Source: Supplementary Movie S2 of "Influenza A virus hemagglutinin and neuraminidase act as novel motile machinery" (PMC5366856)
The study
The authors put fluorescently labelled influenza A virus particles on glass carrying an immobilised receptor, and on cells, and track single particles to ask what the two viral surface proteins, hemagglutinin (HA, binds receptor) and neuraminidase (NA, cleaves sialic acid from receptor), do after attachment.

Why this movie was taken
It is part of the basic description of untreated virus, strain Aichi/2/68 (H3N2), with no inhibitor. There are no cells: the glass is coated with fetuin, a sialoglycoprotein serving as receptor, mixed with albumin (usually 10% fetuin). Bright spots are virus particles labelled with the lipophilic dye R18, shown in greyscale, single panel. Imaging is by TIRF microscopy, which shows only particles next to the glass. Images were usually taken every 1 s for 15 min; the exact timing of this file is not stated and no clock is printed. Playback is 100× speed. Scale bar 1 µm. Coloured lines that the authors drew in the final frame are particle tracks; they may be absent from the frames supplied.

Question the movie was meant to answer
How do individual virus particles behave over time on a receptor-coated surface that has no cell membrane?

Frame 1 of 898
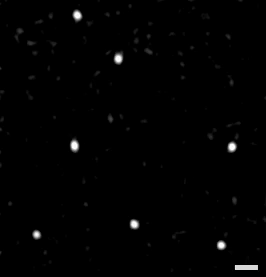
Seven influenza particles sit at the fetuin-coated glass, far enough apart, mostly several micrometres, to be followed individually. R18 in each viral envelope makes the particle shine, and because TIRF lights only a thin layer above the glass, these virions are at or very near the surface and probably already held by receptor. Each spot spans about 0.4–0.5 µm, wider than a typical spherical virion of roughly 0.1 µm, so optical blur sets its size; the slightly elongated spots do not by themselves show virion shape.

From other work, one HA–sialic acid bond is weak, with millimolar affinity, and breaks quickly. A virion carries hundreds of HA trimers, so many simultaneous bonds can hold it while single bonds come and go. NA, less abundant, removes the sialic acids that HA needs. Here fetuin supplies those sugars, fixed to the glass and diluted with albumin, with no lipid bilayer, cytoskeleton or endocytosis to carry a particle. Any displacement must therefore come from bond turnover, receptor cleavage and thermal motion.

With both proteins uninhibited, the test is whether virions stay anchored, detach, or shift to fresh receptor while still bound. One frame gives their starting positions but cannot yet tell mobile from immobile particles.

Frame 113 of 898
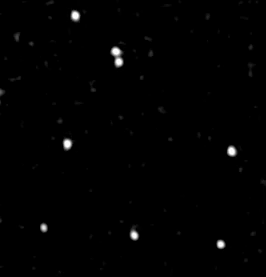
The virions stay at the glass yet change position, each in its own way, so binding through HA is not permanently anchoring them all. The directions differ, so stage drift cannot explain the motion. The lower-left virion jumps about 1 µm one way, lingers, then jumps back past its start, ending only about 0.4 µm away. The lower-middle and left-hand virions shift about 0.5 and 0.3 µm in smaller displacements, while the lower-right one barely moves.

An eighth virion appears between the two upper ones, probably landing from solution. It then moves about 1 µm and stops some 0.5 µm from its neighbour; that spacing does not show contact.

The large moves probably occur when few HA bonds remain, letting thermal motion swing the virion until it binds fresh sugar; the small ones fit gradual bond exchange. NA may help by clearing receptor underneath, but without inhibitor treatment its role is untested here. The return jump argues against steady one-way travel for that virion so far.

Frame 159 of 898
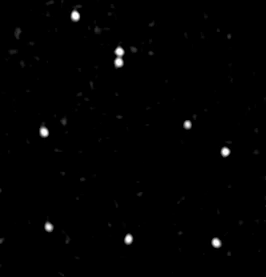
The left-hand virion now shows bound virus switching between local shuffling and a long step: it shifts only about 0.2 µm, stays put, then relocates about 1.1 µm between frames 144 and 151 and holds its new place. A transient shortage of HA bonds, followed by recapture on intact fetuin, would explain this. A brief detachment and rebinding nearby is also possible, since the step itself falls between sampled frames.

The right-hand, lower-middle, lower-right and lower-left virions end only 0.2–0.3 µm from where they were, consistent with bond exchange under the particle, while the top virion stays fixed. Several shift the same way, but the fixed virion and the lower-left one's opposite shift argue against stage drift.

A ninth virion appears by frame 128, probably captured from solution, and creeps about 0.3 µm. The paired virions shift relative to each other, so they are not rigidly joined. NA's contribution remains untested.

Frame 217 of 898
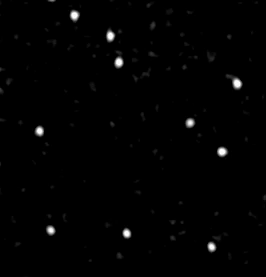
The HA contacts keep every followed virion at the glass, yet allow very different mobility. The upper member of the close pair leaves its neighbour: it moves away in two short shifts of about 0.2 µm, pauses, relocates about 0.6 µm between frames 188 and 198, then drifts back slightly. Its partner does not move, so the two were not aggregated, and stage drift is excluded. Short shifts and a longer step in one particle fit changing bond numbers: many bonds allow only creeping, while few let thermal motion swing the virion to new sugar.

The top virion also stays fixed, probably because of denser local fetuin or more engaged HA. The lower-right one shifts about 0.3 µm, mostly in one step, while the lower-middle and left-hand ones wander 0.2–0.3 µm.

A tenth virion is present by frame 169, probably captured from solution, and creeps only about 0.2 µm, so new arrivals need not travel far. No followed virion is lost, so NA activity has not released any so far.

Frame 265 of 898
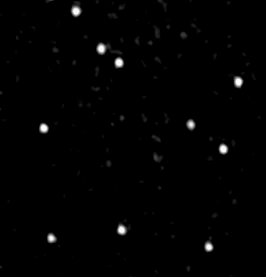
All movement is now by short shifts, suggesting that enough HA bonds stay engaged for contacts to be exchanged without a long swing. The upper member of the close pair travels furthest, about 0.7 µm, but in a chain of shifts each under about 0.25 µm. It first approaches its stationary neighbour, then from frame 249 moves sideways away without touching it. That repeated creeping adds up to the distance an earlier step covered at once. The shifts keep roughly one heading, as expected if NA strips sugar behind the particle and biases rebinding, but so few steps could also line up by chance.

The lower-left virion shifts about 0.35 µm, largely before frame 225, and the left-hand and lower-middle ones about 0.25 µm in different directions. The top virion, fixed until now, shifts about 0.2 µm, so its anchoring was temporary. The right-hand virion and the two later arrivals barely move. All ten remain, with no landing or release seen, so attachment outlasts these rearrangements.

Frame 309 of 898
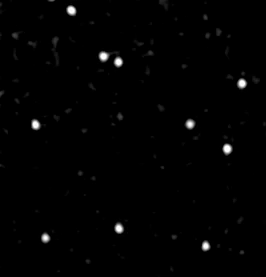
The virions remain bound and keep creeping, with pauses between shifts, as expected if enough HA bonds persist and a particle advances only when several happen to turn over together. The left-hand virion shows this best: it stays within about 0.1 µm until frame 294, then makes two shifts of roughly 0.25 µm in the same direction by frame 309. Two aligned steps could reflect NA stripping the sugar it leaves, or chance.

The upper member of the close pair ends about 0.35 µm from its start, most of it after frame 294, narrowing the gap to its still-fixed neighbour to about 0.7 µm. This is a bend in its path, not a reversal: its heading stays within about 50° of the previous interval's, and the gap shrinks because that path runs past the neighbour. A loosely kept heading is therefore still possible.

The top virion slips about 0.2 µm between frames 272 and 287, then holds, so its anchoring again yields only briefly. The lower-left one shifts about 0.25 µm, while the dimmest right-side virion stays put. No landing, release or long jump is seen.

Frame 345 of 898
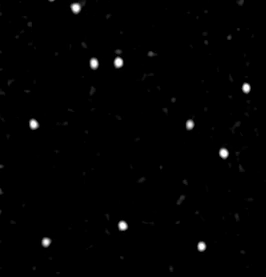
The bound virions keep exchanging HA contacts at different rates. The mobile member of the close pair creeps about 0.25 µm away from its partner by frame 333, steps about 0.3 µm farther by frame 339, then slips back slightly. The gap widens from about 0.7 to 1.1 µm while the partner stays fixed, so approaching a neighbour did not trap it. Judged by its own path, this virion is passing its partner while still advancing: its heading swings again, but it now lies about 1.4 µm from its place at frame 217. Gradual bond turnover fits the creep, a brief fall in engaged HA could allow the quicker step, and receptor cleavage behind it might favour the advance.

The upper of the two brighter right-hand virions holds until about frame 321, then shifts about 0.3 µm; the lower one moves about 0.2 µm by frame 315 and then holds. Starting and stopping independently suggests local changes in bonding rather than flow or drift. The top, lower-middle, lower-right and lower-left virions shift about 0.2 µm, while the dimmest one stays anchored. All ten remain bound, so NA, if active here, has not yet removed enough receptor to free one.

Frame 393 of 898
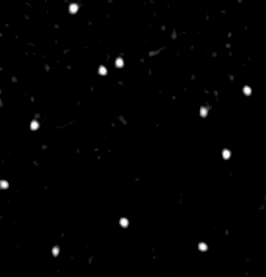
Bound virions can go from anchored to mobile within a few frames. The dimmest right-side virion, still for many frames, relocates about 0.7 µm between frames 369 and 377, then creeps 0.25 µm farther. Its hold was therefore temporary, probably ending when few HA bonds happened to be engaged. Its brightness fluctuates but recovers just before the step, so dimming does not establish lift-off from the glass.

The mobile member of the close pair makes two shifts of about 0.3 µm, swinging sideways toward its fixed partner and closing to about 0.65 µm by frame 377, then backs off to 0.8 µm and holds. The swing is sharp, as random bond exchange allows, yet it does not retrace its path: the virion ends about 0.3 µm farther along its earlier line of advance. The lower-left virion accumulates about 0.6 µm along one rough heading, which receptor cleavage by NA could favour but chance could also produce.

The remaining virions shift 0.15 µm or less. An eleventh appears at the left edge by frame 393, either captured from solution or entering along the surface. None detaches.

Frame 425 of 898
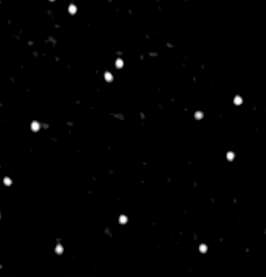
Virions that have barely moved can still break loose locally without leaving the glass. The uppermost right-hand virion holds position through frame 414, relocates about 0.6 µm by frame 420, then nearly stops. This hold-and-jump fits a brief shortage of engaged HA followed by recapture on fresh fetuin. Its nearest neighbours shift only about 0.2–0.25 µm, and the dimmest one creeps early and settles by about frame 409, before the jump, so the trigger was probably local to each particle.

The mobile member of the close pair steps about 0.3 µm in the same window but on a different heading, passing beside its fixed partner and leaving them about 0.75 µm apart. Flow or drift would not produce this, and nor would adhesion between the two.

The eleventh virion moves inward about 0.2 µm and stays bound. The top and left-hand virions barely move, and none is lost. Another particle is only partly visible at the upper edge, so a landing cannot be claimed. Whether NA cleavage primed these moves remains open.

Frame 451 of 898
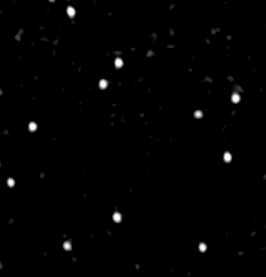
All eleven virions stay bound and move only by short shifts, which suggests enough HA bonds are engaged that contacts are swapped a few at a time. The mobile member of the close pair advances about 0.4 µm in two separated shifts, around frames 429–434 and 442–447, and the gap to its fixed partner widens to about 1.15 µm. It is now past the partner and back on the heading it took around frames 217–345, lying about 2.1 µm from its place at 217. Its sideways swings did not cancel the advance, so a bias in rebinding, as NA cleavage behind the virion could produce, becomes more plausible.

The lower-left virion covers a similar distance differently, shifting about 0.2 µm by frame 429 and then creeping sideways. The lower-middle one creeps about 0.3 µm toward it; these converging paths rule out flow or drift. The virion that jumped before frame 425 now moves only about 0.15 µm, so it probably rebuilt its bonds quickly.

The top virion dims at frame 434 but recovers in place by 438. A brief lift away from the glass, still tethered, is possible, but imaging fluctuation could look the same.

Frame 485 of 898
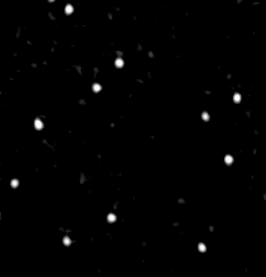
The virions trade HA contacts independently: each spends most of the interval held and shifts in a brief episode, as expected when release needs several bonds to open together. The mobile member of the close pair moves about 0.3 µm, mainly by frame 462, then nearly stops. The left-hand virion holds, steps about 0.2 µm by 468 and stays there; the dimmest one waits until 479 before shifting about 0.3 µm. If frames are 1 s apart, these steps take at most about 6 s. Headings differ, and three virions barely move, so flow or drift is excluded.

The pair's gap widens to about 1.45 µm as the mobile member keeps advancing past its partner. NA cleaving sugar behind the particle could favour that; its path bends from interval to interval, but it has not doubled back since about frame 217.

The middle right-hand virion dims sharply at 462 while others stay bright, then recovers almost in place by 468. A brief tethered lift is possible, although image noise remains an alternative. All eleven remain bound.

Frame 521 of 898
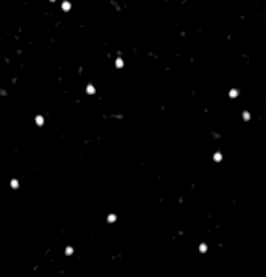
The dimmest right-side virion enters a highly mobile phase and then anchors again, covering about 1.7 µm in two successive relocations: roughly 1.0 µm by frame 491 and 0.7 µm more by 497. After a small settling shift of about 0.25 µm, it holds from 509. It probably had few HA bonds for several frames before re-engaging enough fetuin to stop. Brief release and rebinding remain possible, but a fully free virion would typically diffuse several micrometres in 6 s (if frames are 1 s apart), so intermittent contact is likelier. It passes its upper neighbour at about 0.65 µm without stopping beside it.

The middle right-hand virion holds, then steps 0.35 µm by 515. The lower-left one shifts out and back before jumping about 0.55 µm by 521. Four virions scarcely move, so this is not flow. The close pair's gap widens to about 1.65 µm, prolonging the retreat; biased rebinding by NA or chance could explain it. All eleven remain.

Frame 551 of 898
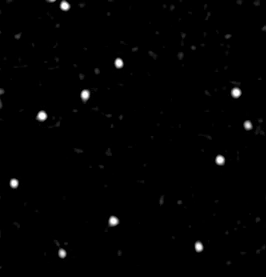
The bound virions return to hold-and-step movement, with the longest step much shorter than the dimmest virion's recent jumps, so most probably keep several HA bonds engaged. That virion shows its re-anchoring was brief: it shifts about 0.2 µm by frame 526 and 0.3 µm more by 536, then holds. The lower-right one makes a single 0.2 µm step by 531, and the lower-left one holds before a similar step at the end.

In the formerly close pair, the member nearer the left-hand virion waits until 541, then steps about 0.35 µm by 546 while the other stays fixed. Their gap reaches about 2 µm, having widened in each interval since frame 425. This modestly favours biased rebinding, as NA cleavage could produce, but a random walk can also drift apart this long.

The left-hand virion meanwhile creeps 0.2 µm toward that member, and such converging paths do not fit flow. All eleven remain bound.

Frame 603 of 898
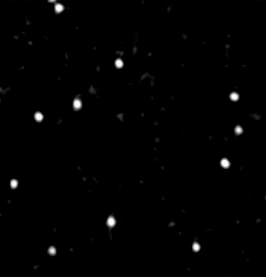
The virions keep swapping HA contacts in short shifts, and the longest net move (about 0.55 µm) is made in stages. The mobile member of the former close pair creeps about 0.35 µm by frame 577, holds until 594, then moves about 0.2 µm more on a similar heading. Its partner stays fixed and the gap reaches about 2.5 µm. The mobile virion now lies about 3.3 µm from its place at frame 217 and has advanced along roughly one line in every interval since. Rebinding biased by NA cleavage would explain such persistence better than random headings, although one particle is weak evidence.

Other virions show no such clear bias: the lower-left one creeps, pauses and turns before moving on, while the uppermost right-hand one goes out about 0.17 µm and returns past its start. The dimmest one pauses from 568 to 586, then resumes. The top virion is anchored until 586, then slips about 0.25 µm, so even long holds end.

The virion below the dimmest moves the opposite way, excluding drift. All eleven remain bound.

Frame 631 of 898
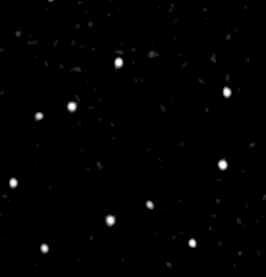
Bound virus now reaches the limit of its hold. The dimmest right-side virion loosens progressively, shifting about 0.4 µm by frame 608 and 0.5 µm more by 612. By 617 that site is empty, and a similarly dim particle sits about 3.9 µm farther along roughly the same heading, then only creeps about 0.2 µm. Most likely HA engagement dwindled until the virion broke free, diffused briefly and was recaptured. A skidding run with sparse bonds fits too, and release of one virion with landing of another cannot be excluded.

The top virion stays bound through 626 but is missing at 631. It may have detached, or stepped out of view, since the field edge lay only about 0.35 µm away. NA cleavage could have favoured either event, but it remains untested.

The retreating member of the close pair creeps about 0.25 µm, widening the gap to about 2.8 µm. The left-hand virion dims at 612–617 and recovers in place, so dimming alone is not release.

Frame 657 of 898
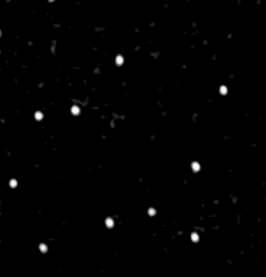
The contacts of one well-anchored virion give way briefly and form again. The middle right-hand virion holds through frame 635, lies about 1.2 µm inward by 640, then keeps that site through 657. It is as bright after the step as before, and no creep leads up to it, so its engaged HA bonds probably ran low by chance and it rebound soon after. Because the step itself falls between sampled frames, a skid and a short release look alike.

Its neighbours settle their contacts at other times. The uppermost right-hand virion shifts about 0.2 µm only after 640, the lower-right one creeps 0.3 µm, mostly after 640, and the dim recaptured particle holds until 653 before moving 0.2 µm.

The mobile member of the former close pair moves 0.2 µm, mostly sideways to its long line of advance, so the advance nearly stalls without reversing. The left-hand virion dims to about half, off and on, most steadily at 649–655, yet its position holds within about 0.02 µm. The other virions do not flicker like this, so it is probably local to this particle, perhaps a virion lifting or rocking on a few remaining HA bonds. The ten virions remaining in view stay bound, and the top one has not reappeared.

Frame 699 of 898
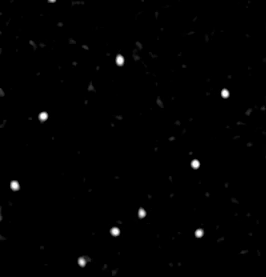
A virion lost from well inside the field now gives the clearest sign that HA attachment is reversible. The mobile member of the former close pair creeps about 0.25 µm sideways by frame 671, slips 0.35 µm back along its long line of advance by 678, and is gone by 685. It had by then travelled nearly 4 µm from its place at frame 217. It was still bright at 678, and R18 spread through the envelope should bleach gradually, so the virion probably left the surface as its last engaged HA bonds opened. A long skid out of view is less likely, since the nearest edge lay over 3 µm away.

The lower-left virion creeps until 671, pauses, then relocates about 1.35 µm in the same 678–685 window and moves 0.5 µm more by 699. It probably stayed loosely held or rebound quickly. Elsewhere, the lower-middle virion steps 0.4 µm only after 692, while the fixed partner stays anchored, so these are local failures of binding.

Nine virions remain. NA may have thinned the receptor beneath the lost one, but chance bond loss would look the same.

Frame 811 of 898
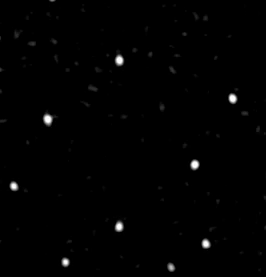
HA binding again proves reversible. The dim virion beside the lower-middle one creeps about 0.5 µm in two shifts along roughly one heading, then vanishes between frames 736 and 755, over 2 µm from the field edge. Its remaining HA bonds probably opened together. Because it was already dim, bleaching is a weaker alternative, and so is joining its neighbour, still about 1.3 µm away.

The lower-left virion shifts about 0.25 µm one way by 736, reverses by about 0.6 µm by 755, then continues in smaller steps, which argues against a fixed heading. The left-hand virion flickers, dimming repeatedly until 779, then slips about 0.2 µm by 783 and is steadily bright from about 800, as a loosely tethered virion might be once it re-engages more HA. The lower-right one holds until 755, then covers about 0.55 µm in stages, while three others stay anchored, so flow is excluded.

A dim particle appears near the lower edge by 811, either captured from solution or entering along the surface. Nine virions are again bound, and NA's role in the loss remains untested.

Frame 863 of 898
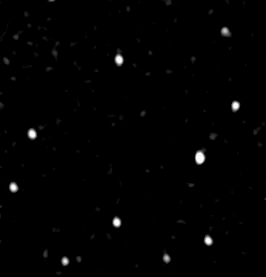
Fetuin still captures new virus while the bound virions keep moving. Beside the inner right-hand virion, a second one is dim at frame 820 and as bright by 828, as expected if it settled from solution into the evanescent layer about 0.4 µm away. They stay apart until 831, when the older virion, anchored there since about frame 640, slips about 0.3 µm and halves the separation to about 0.2 µm. By 837 the two overlap, and by 863 they form one larger, brighter spot that is still elongated, so two virions probably lie side by side. Direct contact or a shared glycoprotein patch is possible, but blur cannot tell, and nothing here requires membrane fusion. Another dim virion appears at the upper right only around 863, too briefly to show firm binding.

The left-hand virion holds until 837, creeps 0.2 µm, then relocates about 0.8 µm by 854 and re-anchors, as a brief shortage of HA bonds would produce. The lower-edge arrival and the uppermost right-hand virion creep about 0.4 µm in different directions, while three others stay anchored. No virion is lost, so enough receptor remains despite any NA cleavage.

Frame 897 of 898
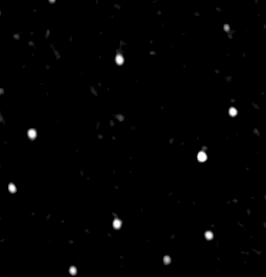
The last stretch shows binding and mobility still coexisting: no bound virion is clearly lost or jumps, and all movement is by short shifts, as expected if several HA bonds stay engaged. The lower-left virion nearest the bottom edge advances about 0.5 µm in stages with pauses between, mostly before frame 886. The dim virion near the lower-right one instead moves about 0.25 µm by 869 and returns by 897, while three or four others stay anchored, excluding flow.

The upper-right newcomer persists, wandering about 0.2 µm; it is dimmer at 897, so its hold may be weak.

The overlapping pair stays elongated through 889, as two virions lying side by side would look. By 897 it is rounder and smaller but still about half again as bright as the single virion was, so closer overlap is likelier than loss of one partner.

Overall, fetuin alone supports anchoring, creeping, stepping and occasional apparent release. NA's share requires inhibitor experiments.

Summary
Influenza virions bind sialic acid on fetuin through many weak HA bonds, so a particle can stay attached while single bonds turn over. Times assume 1 s per frame; 898 frames then match the usual 15 min. Seven virions were present at the start and four more appeared by about 6.5 min (frame 393). Most alternated between holding, creeping by 0.2–0.3 µm and occasionally relocating by about 0.6–1.4 µm, as at frames 144–151, 369–377 and 635–640; earlier work describes the same crawling and gliding for this strain (PMC5752937). Headings differed and some particles held still, so flow or stage drift cannot explain this. No followed virion was lost before about 10 min. Then one vanished near the field edge (by frame 631), one well inside the field (678–685) and a dim one (736–755). New virions were still being captured late, around frames 820–863. Six of the original seven apparently remained at the end. Bond turnover, thermal motion and receptor cleavage by NA would explain this. This movie does not test NA, but in the companion zanamivir movie (S3) ten virions of the same strain each stayed within about 0.1 µm, and none was seen to leave.

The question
Individual virions stay bound for minutes yet move over the receptor, each at its own rate, without needing a cell membrane. The movie shows this clearly. Between frames 1 and 897 the lower-left virion shifted about 2.2 µm net, the left-hand one 1.9 µm and the right-hand one 1.4 µm, while the lower-middle and lower-right ones shifted about 0.7 µm and one stayed nearly fixed. Frames 144–151, 485–497 and 635–640 show long steps. Release is only partly answered: frames 678–685 give the best case. Most tracks look like random walks, but the mobile member of the close pair advanced nearly 4 µm along one rough line from frame 217 until it was lost, bending without doubling back; random headings rarely produce so long a run. Why virions move is not answered here. The zanamivir movie points to active NA, as does work in which blocking NA made binding virtually irreversible and stopped rolling (PMC6107293).

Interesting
First, one virion stayed within about 0.2 µm throughout while its close neighbour passed it and left persistently. The fixed one could have more HA engaged, little active NA, locally dense fetuin, or nonspecific attachment; it behaves much like the zanamivir-treated virions. Its neighbour's run could reflect NA clearing receptor behind it: filamentous virions with NA at one pole move persistently away from that pole (PMC6516830). The motions are certain, the causes unknown, and this is one pair. Albumin-only glass, added sialidase and HA/NA staining of tracked particles would separate these.

Second, the dimmest right-side virion turned highly mobile (485–497), loosened progressively and apparently relocated 3.9 µm (608–617). Dim particles may be smaller, with fewer HA contacts. Confidence is low: this is one particle, its identity across the gap is inferred, dye loading varies, and a bright virion also left. Correlating size by electron microscopy with mobility over many virions would test it.

Third, some virions dimmed and recovered in place (434, 462). The left-hand one did so repeatedly, dim in about a third of frames from 565 to 779, and became steadily bright from about 800, after a 0.2 µm slip. Others rarely dimmed then, so focus is an unlikely cause; lifting or rocking on a tether is possible. Confidence is moderate. Simultaneous TIRF and epifluorescence at higher frame rate would distinguish lifting from dye fluctuation.

